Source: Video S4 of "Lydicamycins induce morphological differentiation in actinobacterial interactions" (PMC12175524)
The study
The authors grow pairs of actinobacteria close together on agar and ask whether diffusible metabolites from one strain affect the growth and development of its neighbour.

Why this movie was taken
It pairs the soil isolate Streptomyces sp. P9-2B2 (wild type) with the laboratory strain Streptomyces coelicolor M145, on potato dextrose agar at 30°C. The methods give 10 µL spore spots 1.5 cm apart. One plate is filmed in a Reshape timelapse imager, without fluorescent markers; colours are those of colonies and agar. M145 can make red prodiginines and blue actinorhodin. In these actinobacteria, aerial hyphae look white and spores greyish. No labels show which side holds which strain, and any extra colony is unexplained. The caption says 21 days; the methods say one image per hour, but 324 frames do not fit both, so the interval is unsure. No scale is given.

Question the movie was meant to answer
How do the two colonies' growth, surface and pigmentation change over time when cultured side by side, and where on each colony?

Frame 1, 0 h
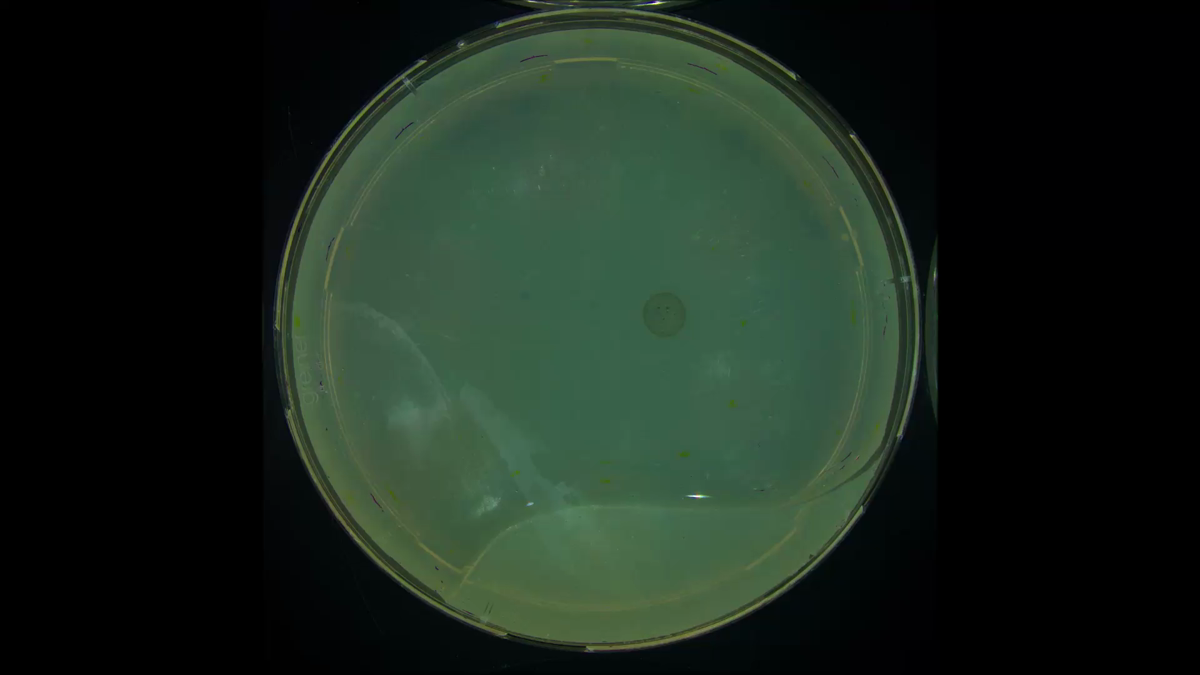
Two Streptomyces strains, the soil isolate P9-2B2 and S. coelicolor M145, share one agar plate and can influence each other through whatever diffuses between them. Streptomyces spores normally germinate into branching hyphae that extend at their tips and burrow into the agar as a substrate mycelium. As nutrients run down, this mycelium raises water-repellent aerial hyphae, which divide into chains of spores. Antibiotic production usually accompanies that switch, and M145 can make red prodiginines and blue actinorhodin. Potato dextrose agar is rich in sugar, which can delay development. The experiment asks whether a neighbour's metabolites, or its competition for nutrients, alter this programme; an effect of the neighbour should be strongest on the facing edges.

At present the system is at or near inoculation. Only one spot is evident, a sharply bounded, faintly grey-brown disc that is probably the footprint of a dried drop of spores, though very early growth cannot be excluded. Its partner cannot be made out, perhaps because its spores are paler or sparser. Neither white aerial mycelium nor red or blue pigment is apparent, so neither strain has visibly begun development or pigment production. The disc is probably P9-2B2, because that isolate also starts as a brownish disc when filmed alone in this study, and as the darker of two spots beside M1146, a derivative of M145.

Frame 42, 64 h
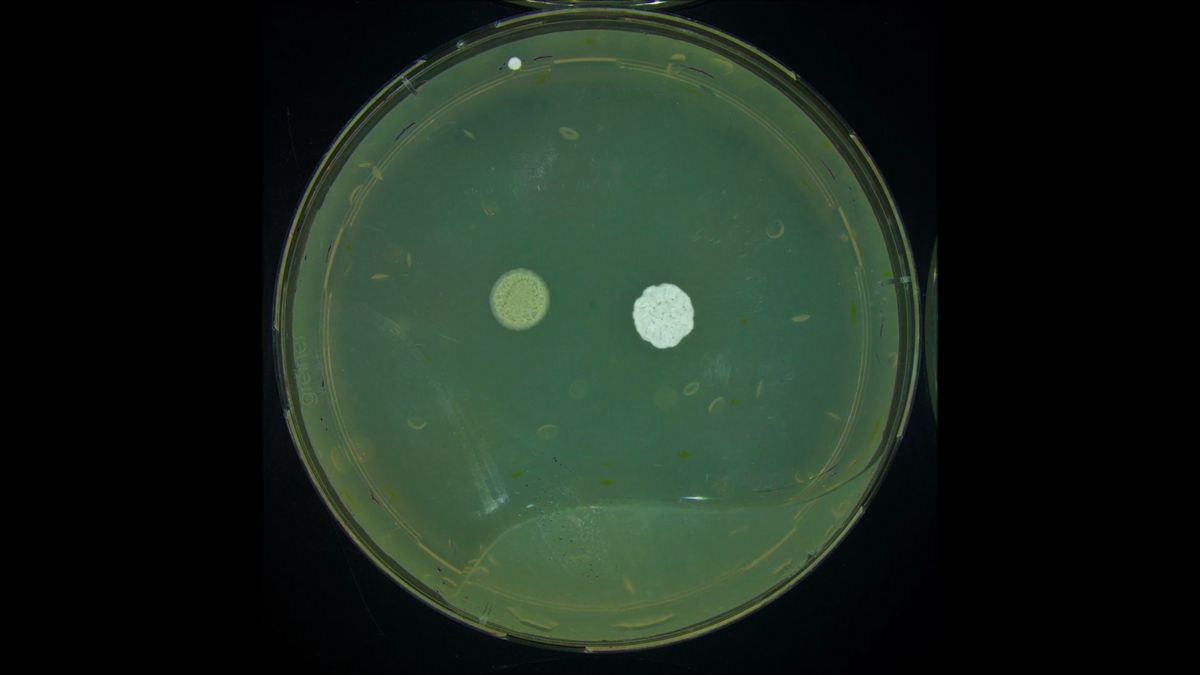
Both spots have germinated and spread, but the two strains are now at different developmental stages. The disc seen at the start barely changed by 11 h, which fits an ungerminated spore deposit. It turned mottled by 22 h, began whitening by about 30 h and was covered by 42 h, so its hyphae rose into the air within about a day of visible growth. Since then it has mainly expanded into a lobed, wrinkled colony, probably because crowded mycelium buckles as it grows.

The partner emerged by 22 h as a thin film and thickened into a cream, granular mat with a paler, probably younger, rim. It remains mostly substrate mycelium. The white colony is very probably P9-2B2: filmed alone in this study, that isolate also raises a continuous white coat in roughly two days, whereas the M145 derivative M1146 stays an uncoated mat far longer. Neither colony shows red or blue pigment or a clear difference on its facing edge, so the lag looks intrinsic to the strains. A tiny colony near the plate rim, translucent by 25 h and white by 30 h, follows the white colony's timetable, so it is probably a stray P9-2B2 spore's offspring, although a contaminant cannot be excluded.

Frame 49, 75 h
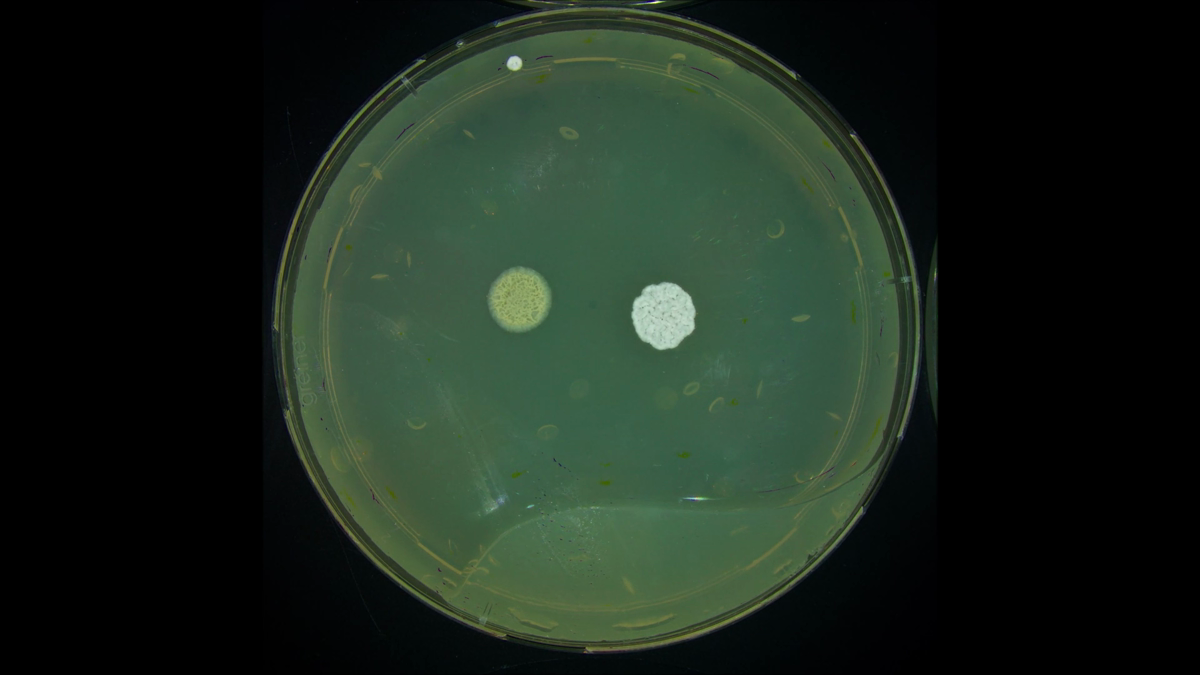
Both colonies are still growing outward slowly and at similar rates, each widening by only a few percent, so their developmental difference does not come from one of them having stopped growing. Hyphal tips at each margin are probably still reaching fresh agar. Neither colony is visibly flattened or held back on its facing edge, which gives no sign yet of strong inhibition across the gap.

The slower strain is changing more. Its granular mat gradually turns yellower and its granules become coarser, joined ridges, while a smooth, paler rim persists. The older interior is probably thickening and buckling as hyphae crowd together, as its partner did earlier, but without raising a white aerial layer. The yellowing could be denser mycelium or a yellow metabolite; S. coelicolor can make yellow coelimycin, but colour alone cannot identify it. No red or blue pigment is evident. The partner keeps its white, folded aerial coat, with no greying to suggest mature spores.

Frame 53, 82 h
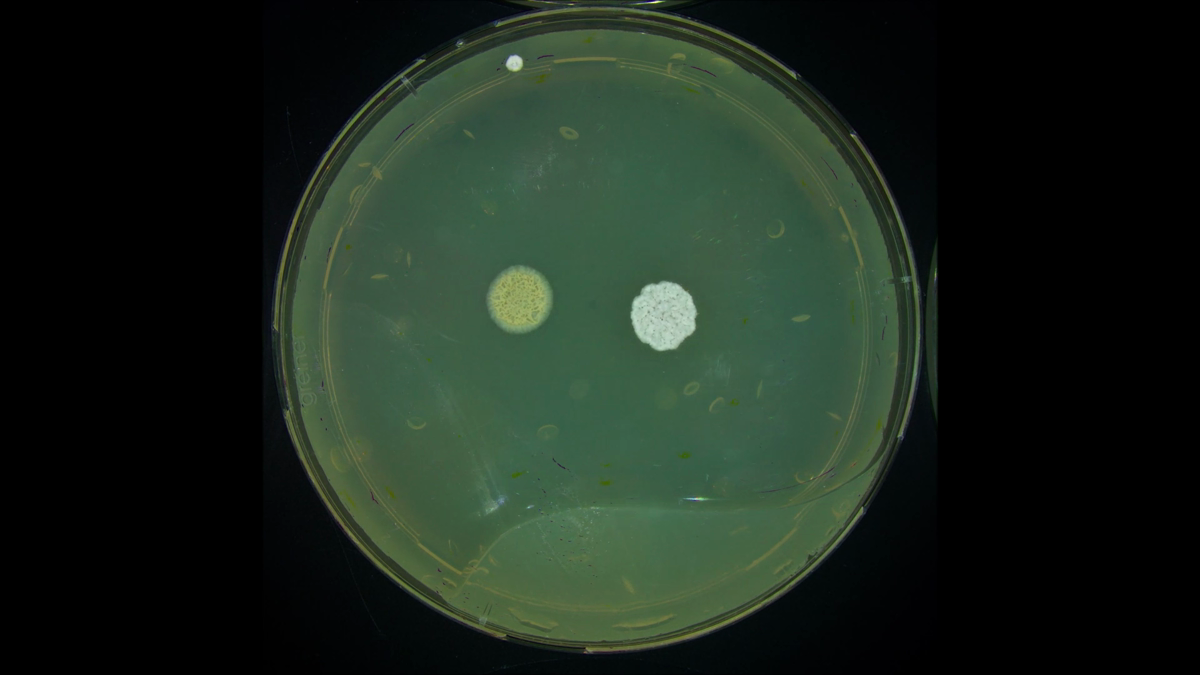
Both strains stay in the states they had reached, and their mycelia spread only slightly further, again by a few percent and about equally. Neither facing margin lags behind the outer one, so there is still no visible sign that diffusing metabolites or nutrient depletion in the gap restrain growth.

The slower colony continues to mature from the inside outward. Its ridged interior turns a somewhat deeper, more golden yellow, while the smooth rim, probably the youngest hyphae, stays pale. This gradual change across the interior, rather than on the side near the neighbour, fits ageing and thickening of the substrate mycelium, perhaps with a yellow metabolite, better than a local response to its partner. It still raises no white aerial coat and makes no evident red or blue pigment.

The partner keeps its white aerial mycelium without greying. The agar around it is starting to brown very faintly, more than beside the yellow colony and fading with distance, which suggests a secreted product. P9-2B2 grown alone in this study develops a strong brown halo, so the white colony is probably already releasing that diffusible pigment into the shared agar. Whether the pigment, or anything released with it, affects the neighbour is not shown.

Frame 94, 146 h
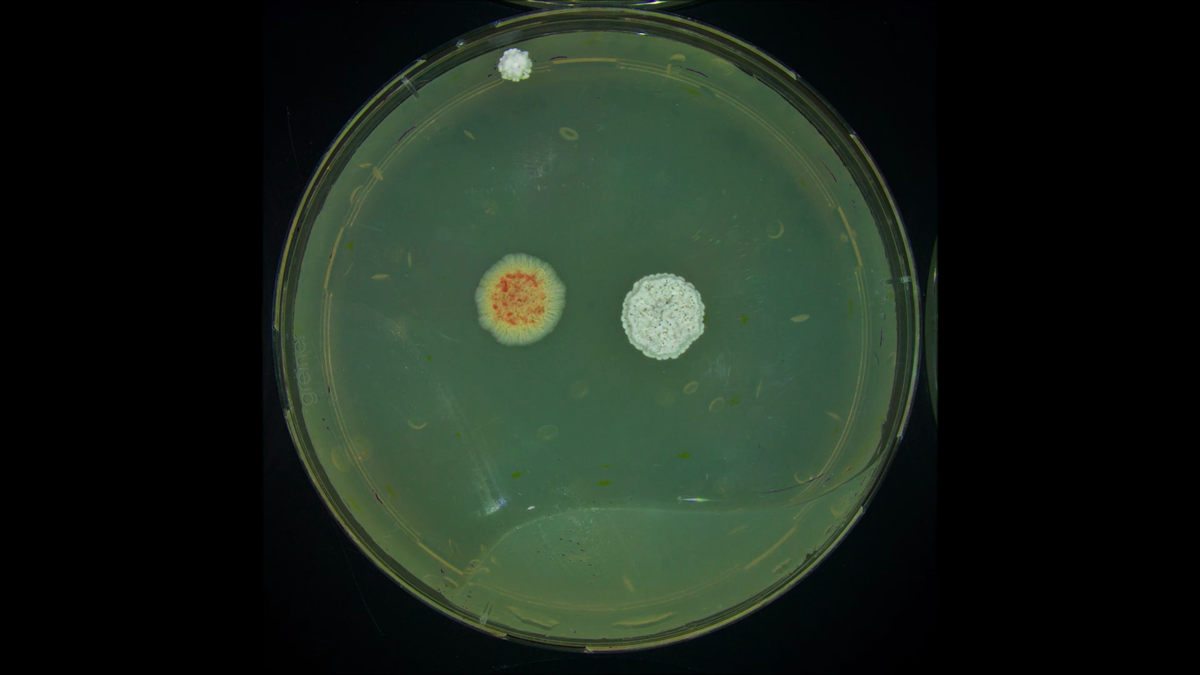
The yellow colony has switched on a red pigment in its oldest mycelium. Orange patches are faint by 93 h and clear by 104 h, then deepen and merge within the ridged interior. The hyphae added since 82 h form a pale, radially furrowed rim without red. This supports its being M145, which makes red prodiginines; these largely stay with the cells, fitting the unreddened agar. Actinorhodin is an alternative, since it is red in acid and potato dextrose agar is usually acidic. Crowding and starvation probably trigger production. The pigment is no stronger toward the neighbour, so age explains its pattern better than a local response, although a neighbour effect on timing remains possible.

The yellow colony widens by about a third, the white one by about a quarter, each about equally on facing and outer sides. The white coat is already dark-speckled by about 100 h, perhaps with exudate droplets or pits. It splits near its centre at about 118 h, probably from buckling, and the rift is nearly covered again by 146 h, so the mycelium beneath can probably regrow an aerial coat. P9-2B2 alone also splits and re-covers its rifts, so no neighbour is needed. Widespread greying, expected of spores, is not evident.

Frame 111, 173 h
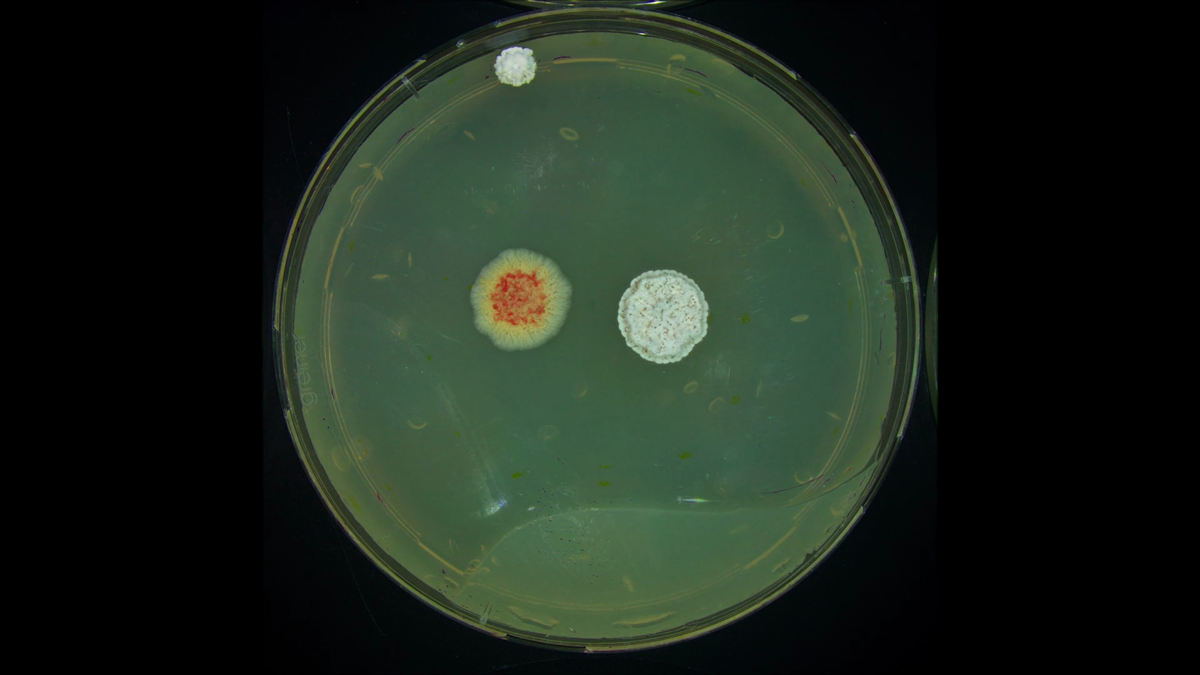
The yellow colony, probably M145, keeps loading red pigment into the mycelium that already held it. The orange-red patches deepen steadily to a stronger red, yet the red core hardly widens while the colony gains about 12% in diameter. The yellow zone does move outward, into the furrowed rim. This refines my earlier point: age alone may not suffice, and production may also need the crowding or starvation of the ridged founding mycelium, though younger hyphae could simply lag. The core reddens on all sides and the surrounding agar does not, so there is still no visible response directed at the neighbour.

The white colony widens by nearly a tenth, equally on both sides. Its specks turn browner, and brownish marks line parts of its inner rim, perhaps pigmented exudate or exposed substrate mycelium; general greying is absent. The stray white colony, far from both, advances its margin at a similar absolute rate. If it is the same strain, which is unproven, the neighbour is not slowing the white colony much.

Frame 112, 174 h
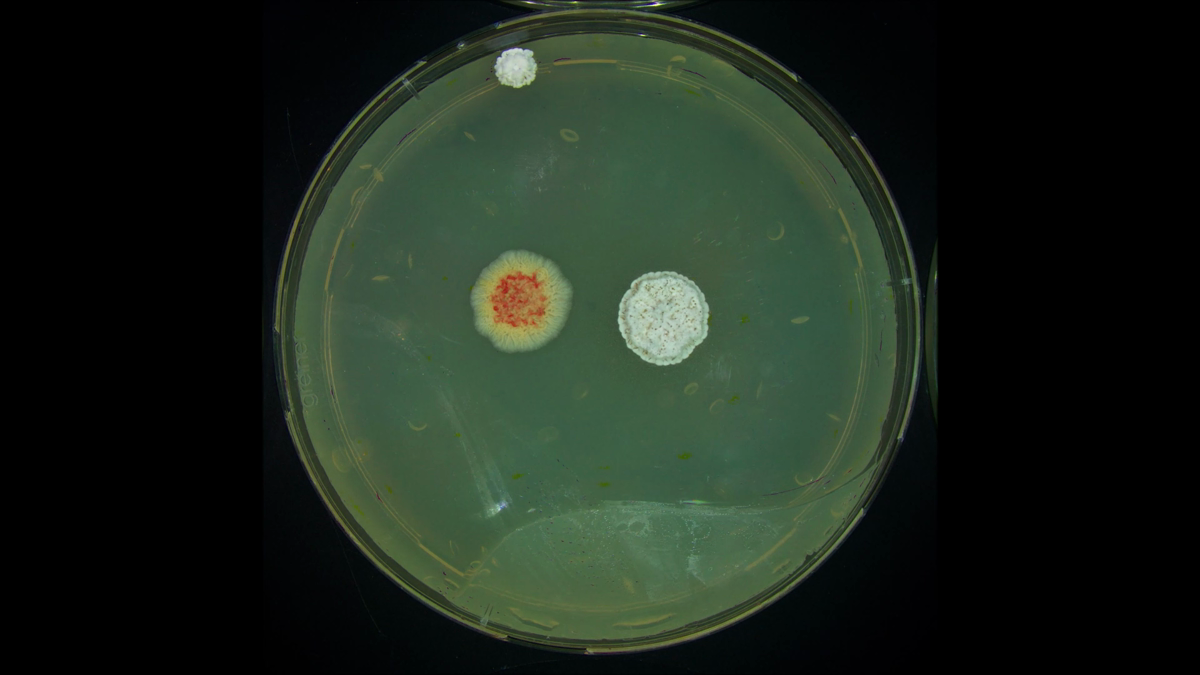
Neither colony visibly changes over this single step, as expected for mycelia whose margins and pigments have been shifting over tens of hours. The probable M145 keeps its red pigment in the ridged founding mycelium, with the yellow zone and pale furrowed rim as before. The white colony keeps its brown-specked aerial coat, without general greying to suggest spore maturation. The same specks persist in the same places, so they belong to the colony surface, as exudate, pits or exposed mycelium, rather than being passing reflections.

The one abrupt difference, a pale, wet-looking film near the plate edge far from both colonies, is probably condensation or liquid on the lid or agar, since it appears too suddenly and too far from any margin to be hyphal growth. It therefore gives no evidence of a secreted product or of one strain acting on the other.

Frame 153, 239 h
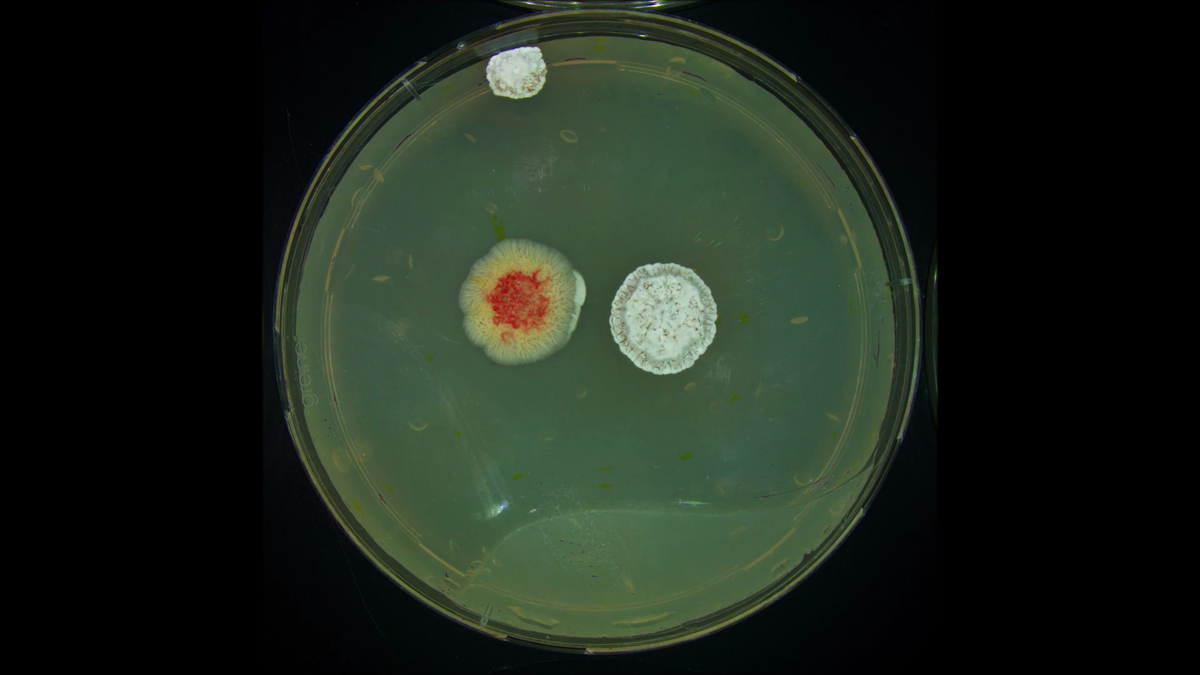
The probable M145 now shows its first change confined to the side facing its neighbour. A pale, smooth strip appears at that margin by about 207 h and becomes an opaque, whitish crescent by 239 h. The crescent also grows out as a bulge, its front advancing roughly half again as fast as the colony's other edges, so the hyphae there are extending faster as well as changing character, with no sign yet of inhibition. They may be raising aerial mycelium in response to diffusing metabolites or nutrient depletion as the gap roughly halves. A faster-growing mutant sector could look similar. However, M1146, an M145 derivative that lacks the four main antibiotic clusters (PMC3871631), also whitens first on its facing side beside P9-2B2 in this study, which makes a chance mutation less likely and shows that red and blue pigments are not needed for this response.

Elsewhere both colonies widen by about a fifth. Red pigment deepens in the founding core, with no bias toward the crescent, so the two traits seem separately controlled. The white colony's rim becomes folded and grey-brown all round, perhaps through early sporulation or exposed mycelium, and the agar around it browns further, as it does around P9-2B2 alone. The distant stray colony also gains brown specks, suggesting that speckling needs no close neighbour if the strains match.

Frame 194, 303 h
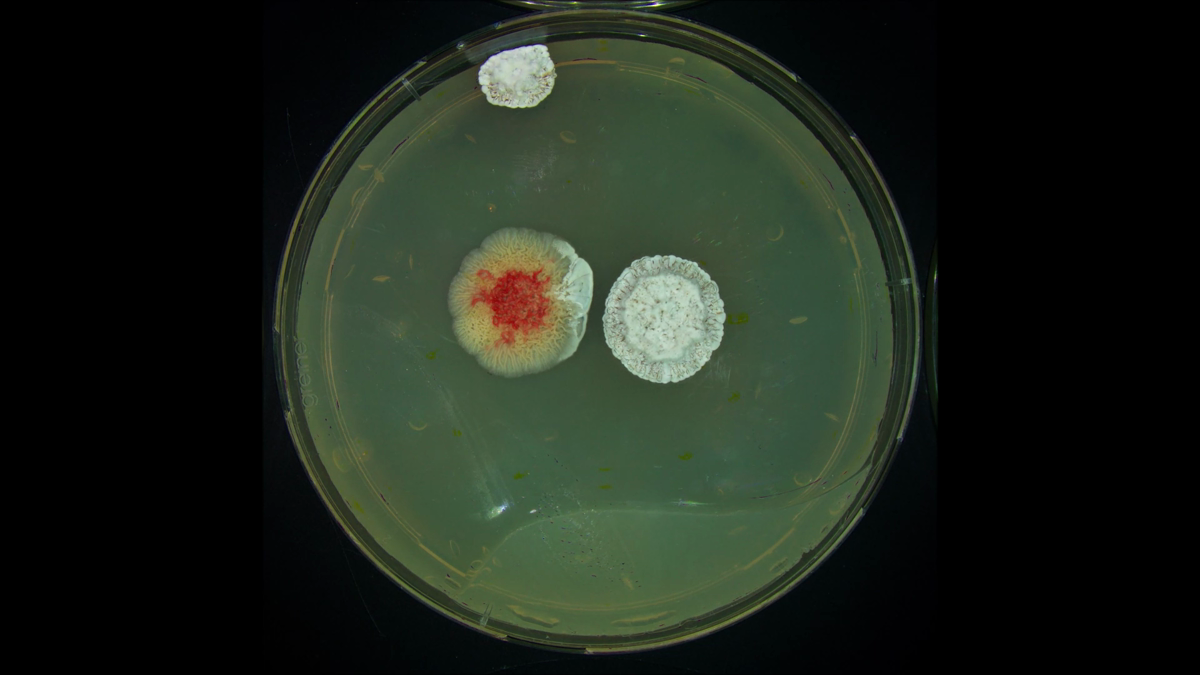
The probable M145 is now converting mycelium it had already laid down on the side facing its neighbour. The crescent extends along the margin, then from about 270 h pushes inward as white streaks over yellow ridges, nearly reaching the red core by 303 h. Because old mycelium is changing, a spontaneous mutant sector at the growing edge, which I raised earlier, becomes still less likely; aerial hyphae induced by a diffusing metabolite or local starvation fit better. In other streptomycetes, neighbours' siderophores or surfactants can trigger aerial growth, but the cause here is unknown.

The crescent's front, which had led the colony, slows after about 270 h while the far edge keeps advancing, the first hint of growth restraint as the gap shrinks by about half again without contact. The white colony shows no comparable slowing and still widens by about an eighth. Red pigment spreads in branches beyond the founding core, mainly away from the neighbour, so the whitening is not accompanied by more pigment. The white and stray colonies both keep broadening folded, brown-speckled rims.

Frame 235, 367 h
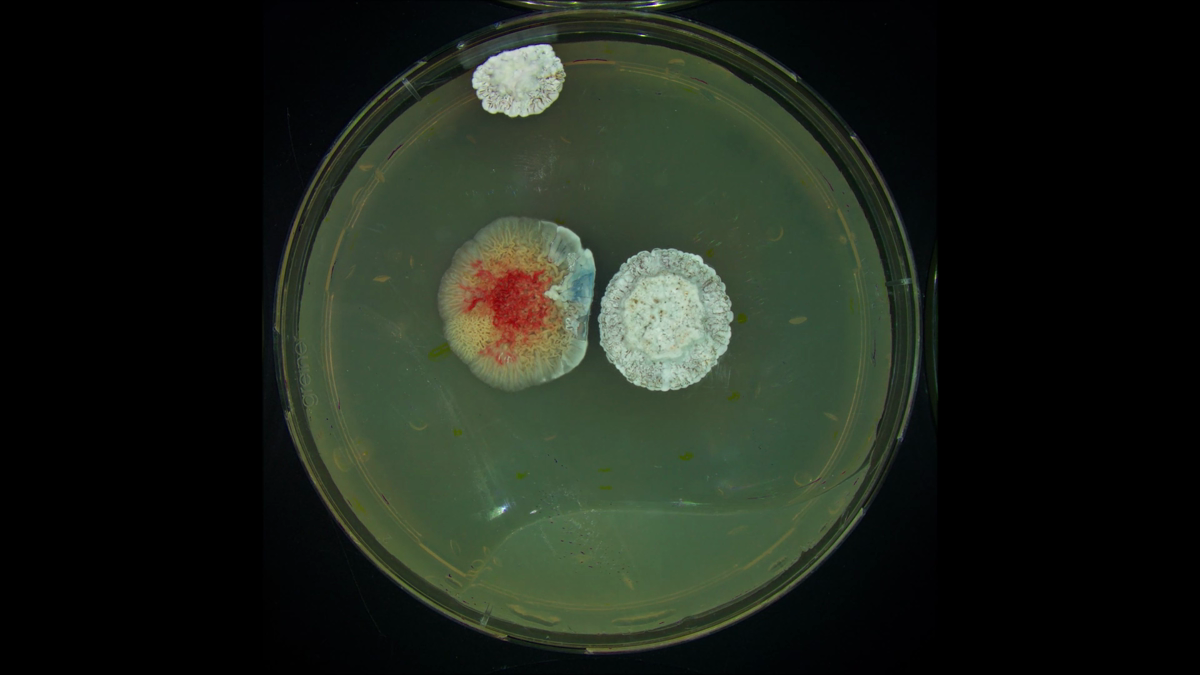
The probable M145 has switched on a blue pigment inside its crescent, at the part of the margin closest to its neighbour. A tint emerging at about 306–309 h is clear by 319 h, strongest at roughly 335–350 h and starting to pale by 367 h within much the same wedge, so the whitened region is now pigmented after all. It is most likely actinorhodin, which strengthens the identification. Because actinorhodin is blue only under alkaline conditions, local pH may have risen too. The placement fits induction by the neighbour's metabolites or by starvation in the gap; elsewhere, competition for iron with a neighbour triggers actinorhodin without contact (PMC7174319). The wedge's sharp borders keep a genetic sector possible.

The crescent's front has almost stopped while the colony's other edges advance, which strengthens the evidence for local growth restraint. The white colony's facing edge still creeps forward, at about 60% of its outer edge's pace, leaving a thin gap. Parts of the crescent turn translucent, furrowed or pitted, so its white layer may be collapsing, becoming wet or lysing. Red pigment keeps branching outward on the other sides, and by about 360 h one such branch raises a few white flecks, the first aerial-looking growth away from the facing side.

